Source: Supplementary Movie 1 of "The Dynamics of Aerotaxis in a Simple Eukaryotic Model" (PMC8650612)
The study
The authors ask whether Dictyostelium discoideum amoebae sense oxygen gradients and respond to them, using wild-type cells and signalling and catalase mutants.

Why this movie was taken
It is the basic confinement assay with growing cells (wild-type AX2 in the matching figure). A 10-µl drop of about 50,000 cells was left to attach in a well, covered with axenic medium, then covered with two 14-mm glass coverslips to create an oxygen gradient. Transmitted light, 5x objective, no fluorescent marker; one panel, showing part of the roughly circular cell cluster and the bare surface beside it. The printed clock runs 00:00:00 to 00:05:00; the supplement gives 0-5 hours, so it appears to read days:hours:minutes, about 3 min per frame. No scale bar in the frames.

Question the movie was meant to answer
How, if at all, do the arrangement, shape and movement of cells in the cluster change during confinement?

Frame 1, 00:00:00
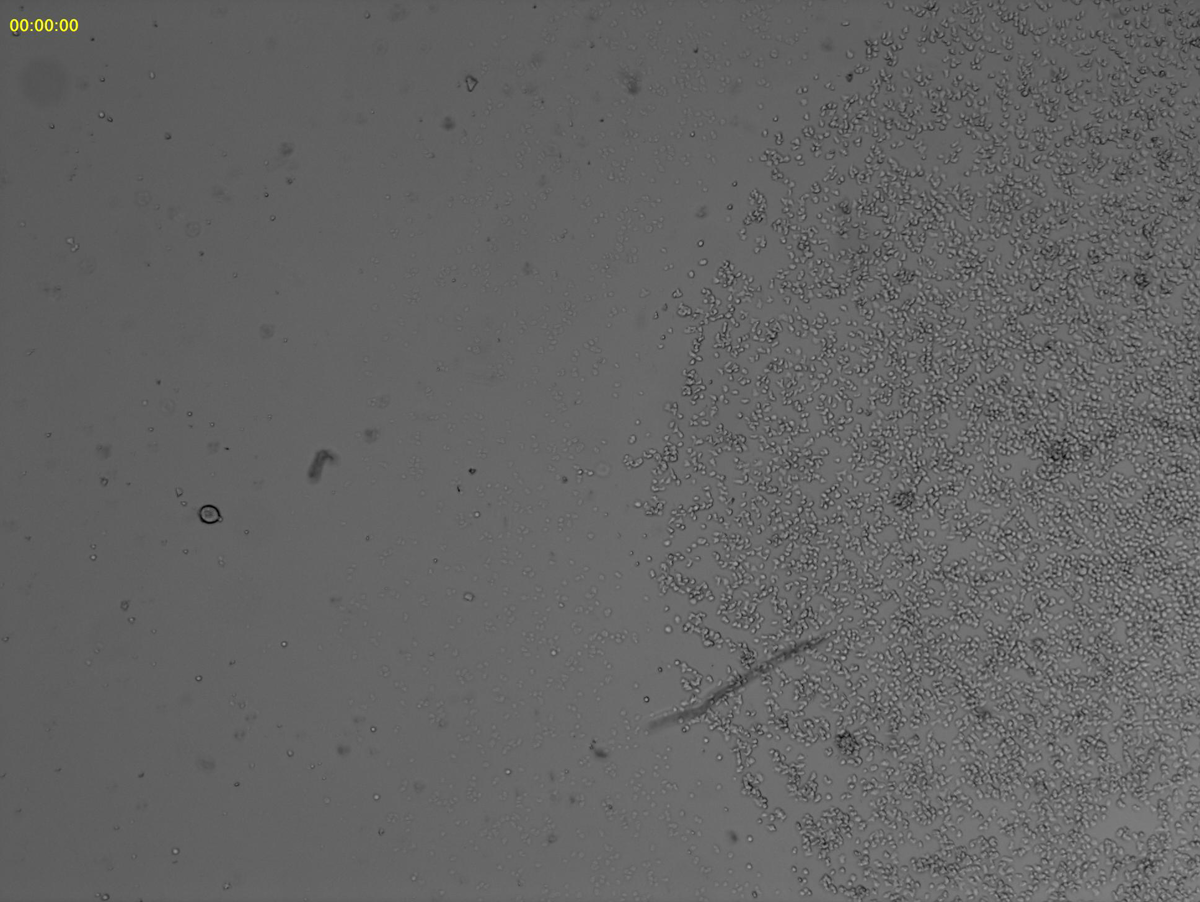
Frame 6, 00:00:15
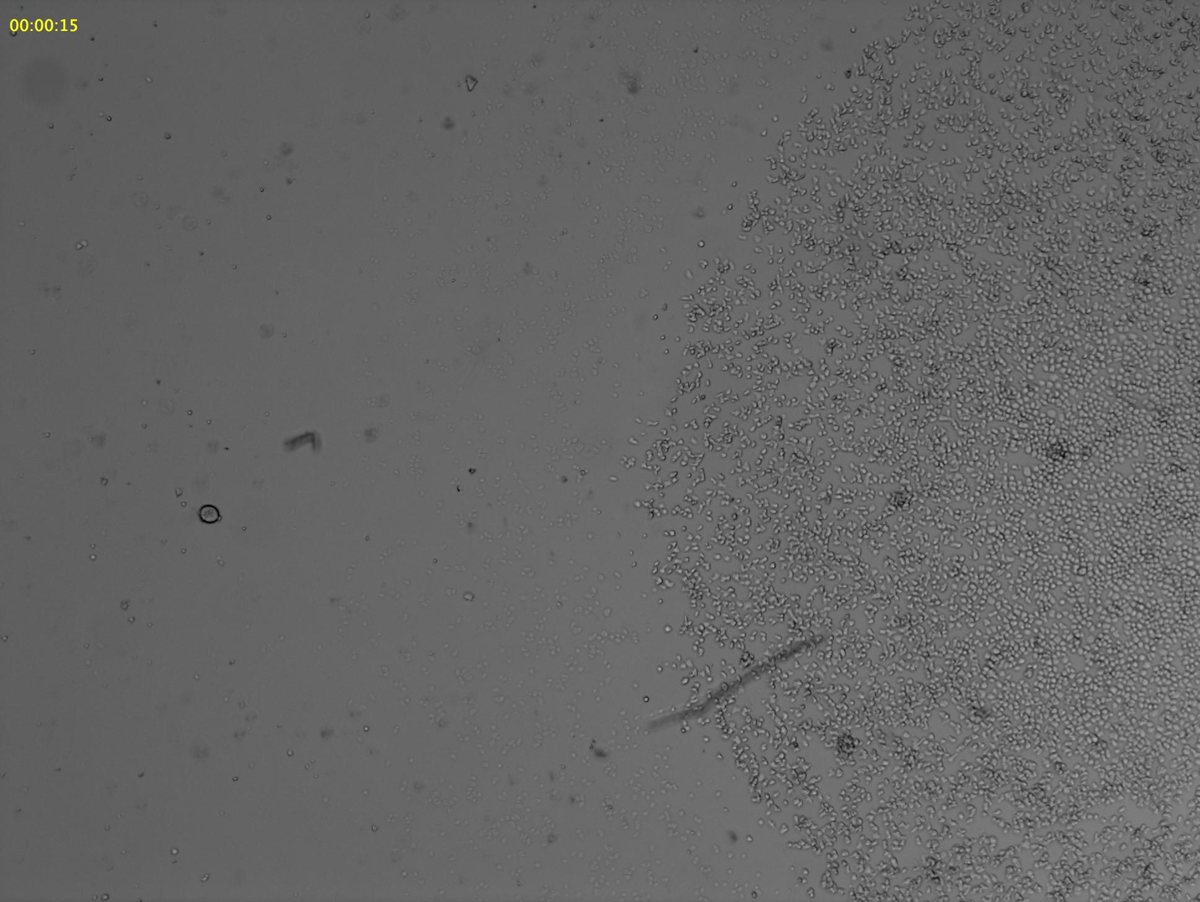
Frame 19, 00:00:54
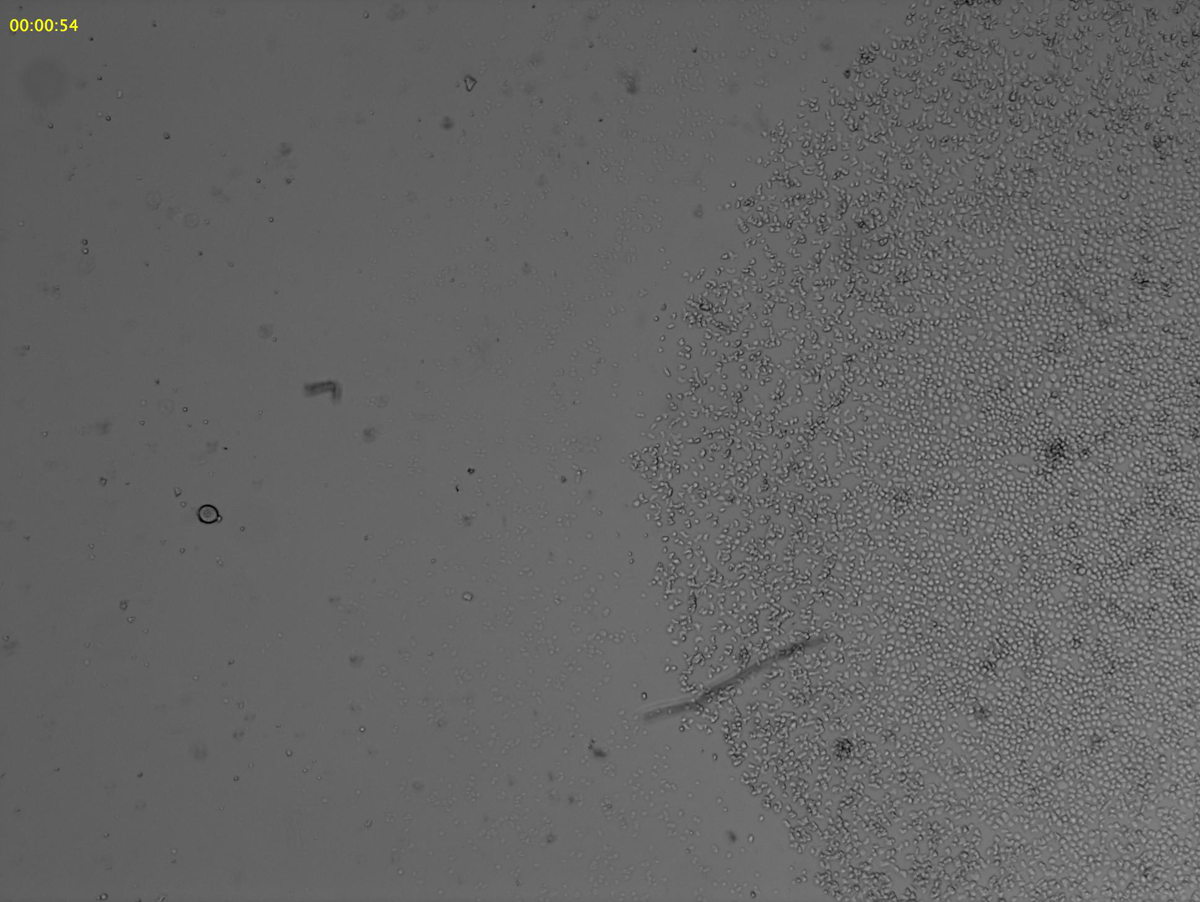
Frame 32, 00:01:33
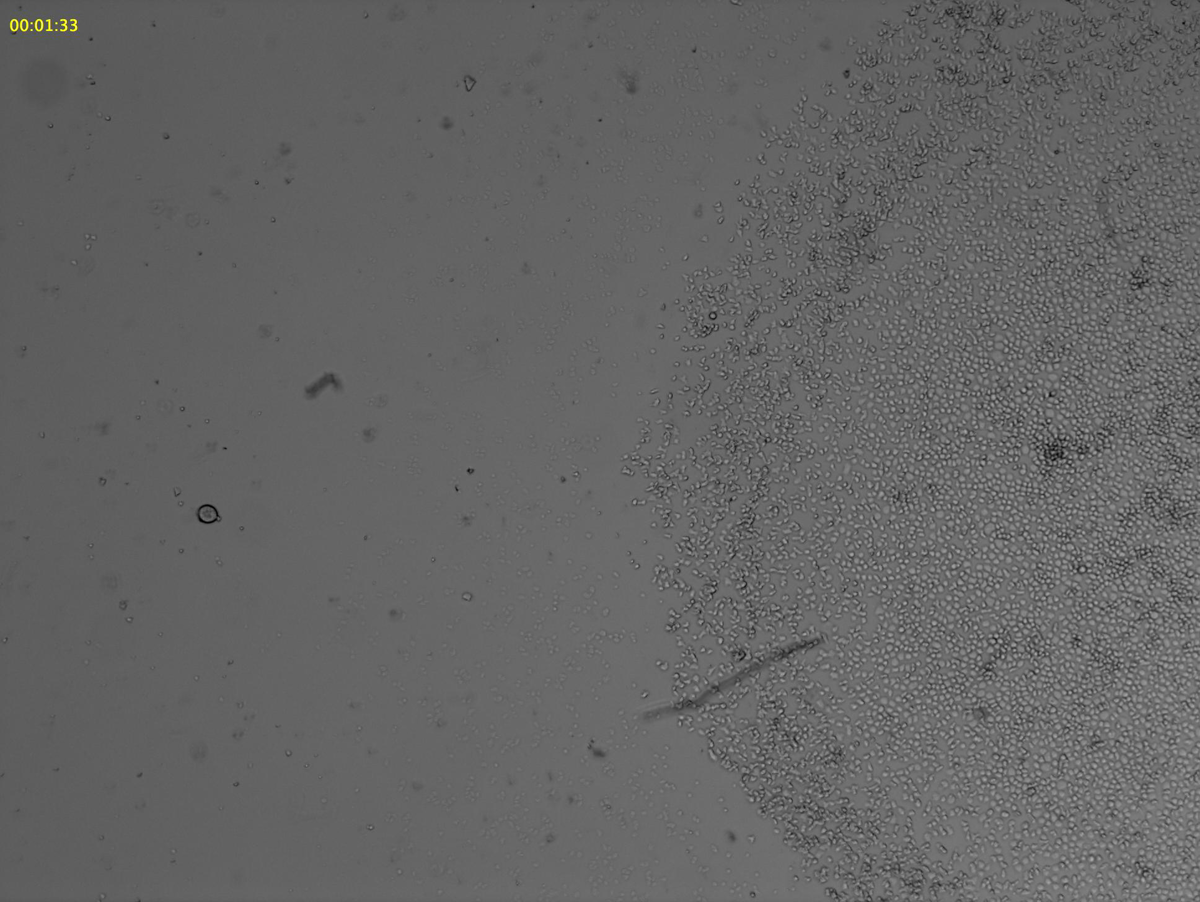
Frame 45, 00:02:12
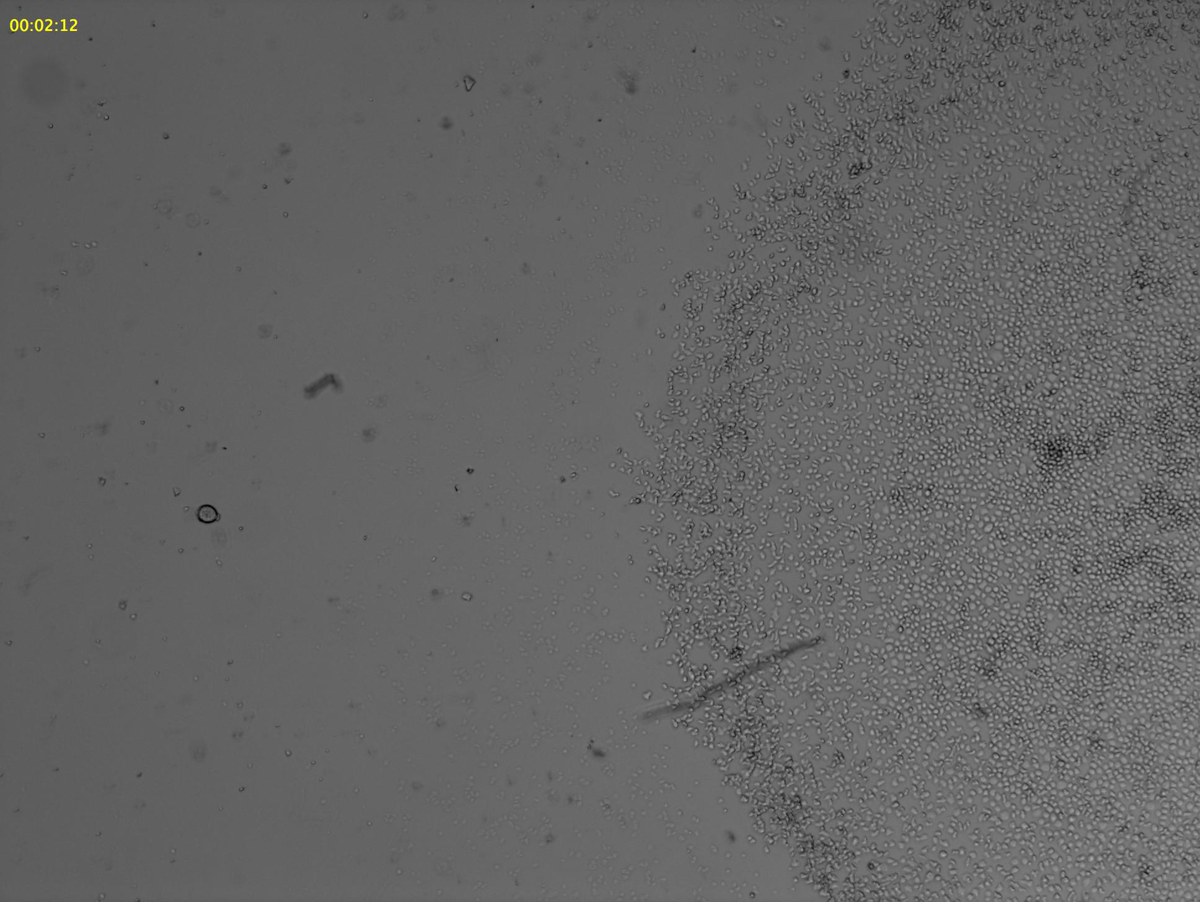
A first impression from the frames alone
The margin stays put for about two hours although its cells crawl freely and nothing visible blocks them. Seen in frames: belt amoebae change place between frames throughout, yet the patch edge stays almost where it was at the start and very few cells appear on the bare surface. Inference: undirected crawling at ordinary Dictyostelium speeds should blur and spread such an edge over two hours, so something seems to hold the cells in. Candidates are weak bias back from well-oxygenated fluid, lower motility at higher oxygen, cell-cell attraction, or a surface coat left by the settled drop. The usual account explains why rear cells move outward, but not why front cells fail to disperse before the ring arrives.

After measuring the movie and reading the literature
Patch edge stays put longer than wandering predicts
In one covered patch of amoebae the outer edge barely spreads for about two hours; slow wandering of the edge cells explains much of this, but about half as many cells lie beyond the edge as their measured wandering predicts, for a reason not tested.

Two tests that would settle the cause could not be run: no uncovered movie and no finely timed tracking of margin cells are available. What follows rests on one movie.

The observation holds. The outer edge of this covered patch of growing Dictyostelium sags about 16 µm inward in the first hour, is about 12 µm outside its start at 2 h 15 (-2 to 21 µm across thresholds) and reaches about 120 µm by 5 h, after the dense ring arrives. Cells beyond a fixed radius number 18, 15, 28 and 75 at frames 3, 21, 46 and 61, and the same without debris masking.

The reader supposed that freely crawling cells should blur the edge. Isolated margin cells are slower than that in hour one: a median 4.6 µm per three minutes, 37% of 255 steps under 3 µm, doubling to 9.2 µm afterwards. Slow wandering at this rate spreads cells only about 50 µm in two hours, so a nearly still edge is less strange than it looks.

It does not explain everything. I let the real starting positions diffuse freely at about the measured rates, 9 then 15 µm²/min. At 2 h 15 this predicts 43.5 cells beyond 540 px and 26.4 beyond 550 px; 28.0 and 13.7 were seen, a shortfall of 2.1-2.2 standard errors. At 530 px there is no shortfall. Clumping and linking errors make these errors optimistic. My first draft called the shortfall modest; this test made me narrow that.

The other movies do not confirm a general rule. In Video 3, starving cells spread past their edge within two hours, from 0 to 8 cells beyond x=720 by 108 min, which also shows that the method detects spreading. In Video 2, growing cells, counts depend on the detection threshold and are inconclusive.

Cause is inference. Published work shows slower motion in normal oxygen and at high density, which fits slow margin cells. Contact within the visible clumps is the leading candidate for the remainder, untested. Inward steering is not shown: time-reversed tracking leaves a drift near zero within error for isolated cells, although one early band gave -0.74 µm per three minutes. A surface boundary is unlikely because the edge later moves past it.

The paper plots the still flank in Fig 2B without asking why. Its uncovered flank is also nearly still at 40 min and then spreads. What is left as new is a two-fold shortfall in one movie.

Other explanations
1) Contact or cohesion in clumps, about 30% as the cause of the shortfall. For: margin cells sit in shifting clumps and the shortfall exceeds what single-cell D gives. Not tested; needs an adhesion mutant or finer tracking. 2) Inward steering, about 8%. Half the forward-minus-reverse step in isolated margin cells is -0.4 µm per 3 min in hour 1 and +0.3 later, each with error about 0.3-0.4 (n=223/215 and 254/248), so no drift is shown, though -0.74 in the outermost band in hour 1 is not excluded. Aerotaxis is not expected above 2% oxygen. 3) Surface boundary left by the drop, about 7%. Against: the edge later moves past that line. Not tested with a conditioned surface. 4) Cover alone, about 2%: covered starving cells disperse, though food and medium also differ there; for it, the published uncovered edge spreads more by 120 min. 5) Drift, focus or detection, about 3%: margin contrast stays 10.7-13.0 through f46 and counts survive removing the mask.

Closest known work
Nearest opened: PMC8378850 (passages read), the same covered-spot assay with fewer cells; gives normoxic and hypoxic motility and the ring; the passages read do not treat the margin before the ring arrives. PMC8924511 (opened in full), commentary on the source paper: zero net flux from ring to front, no aerotaxis expected above 2% oxygen; concerns the established ring. PMC3207821 (passages read): vegetative motility falls with density through a secreted factor; no patch edge. PMC8650612 (source): edge profile plotted, not explained. PMC5908535 could not be opened. Left as new: only the roughly two-fold shortfall at the margin of one movie.

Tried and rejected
My first draft called the shortfall modest; the hour-specific D went against that and the claim was changed. It also claimed Video 2 as a repeat; threshold checks and viewing do not support that. Neighbour-count displacement statistics were swamped by density change. Raw inward drift of tracked cells was partly mis-linking toward the dense side. The early fall in outer counts in a check included clock text and debris. Circle-fit radius was unstable. Could not run: uncovered movie, conditioned surface, catalase mutant, 15-30 s tracking; no such files.

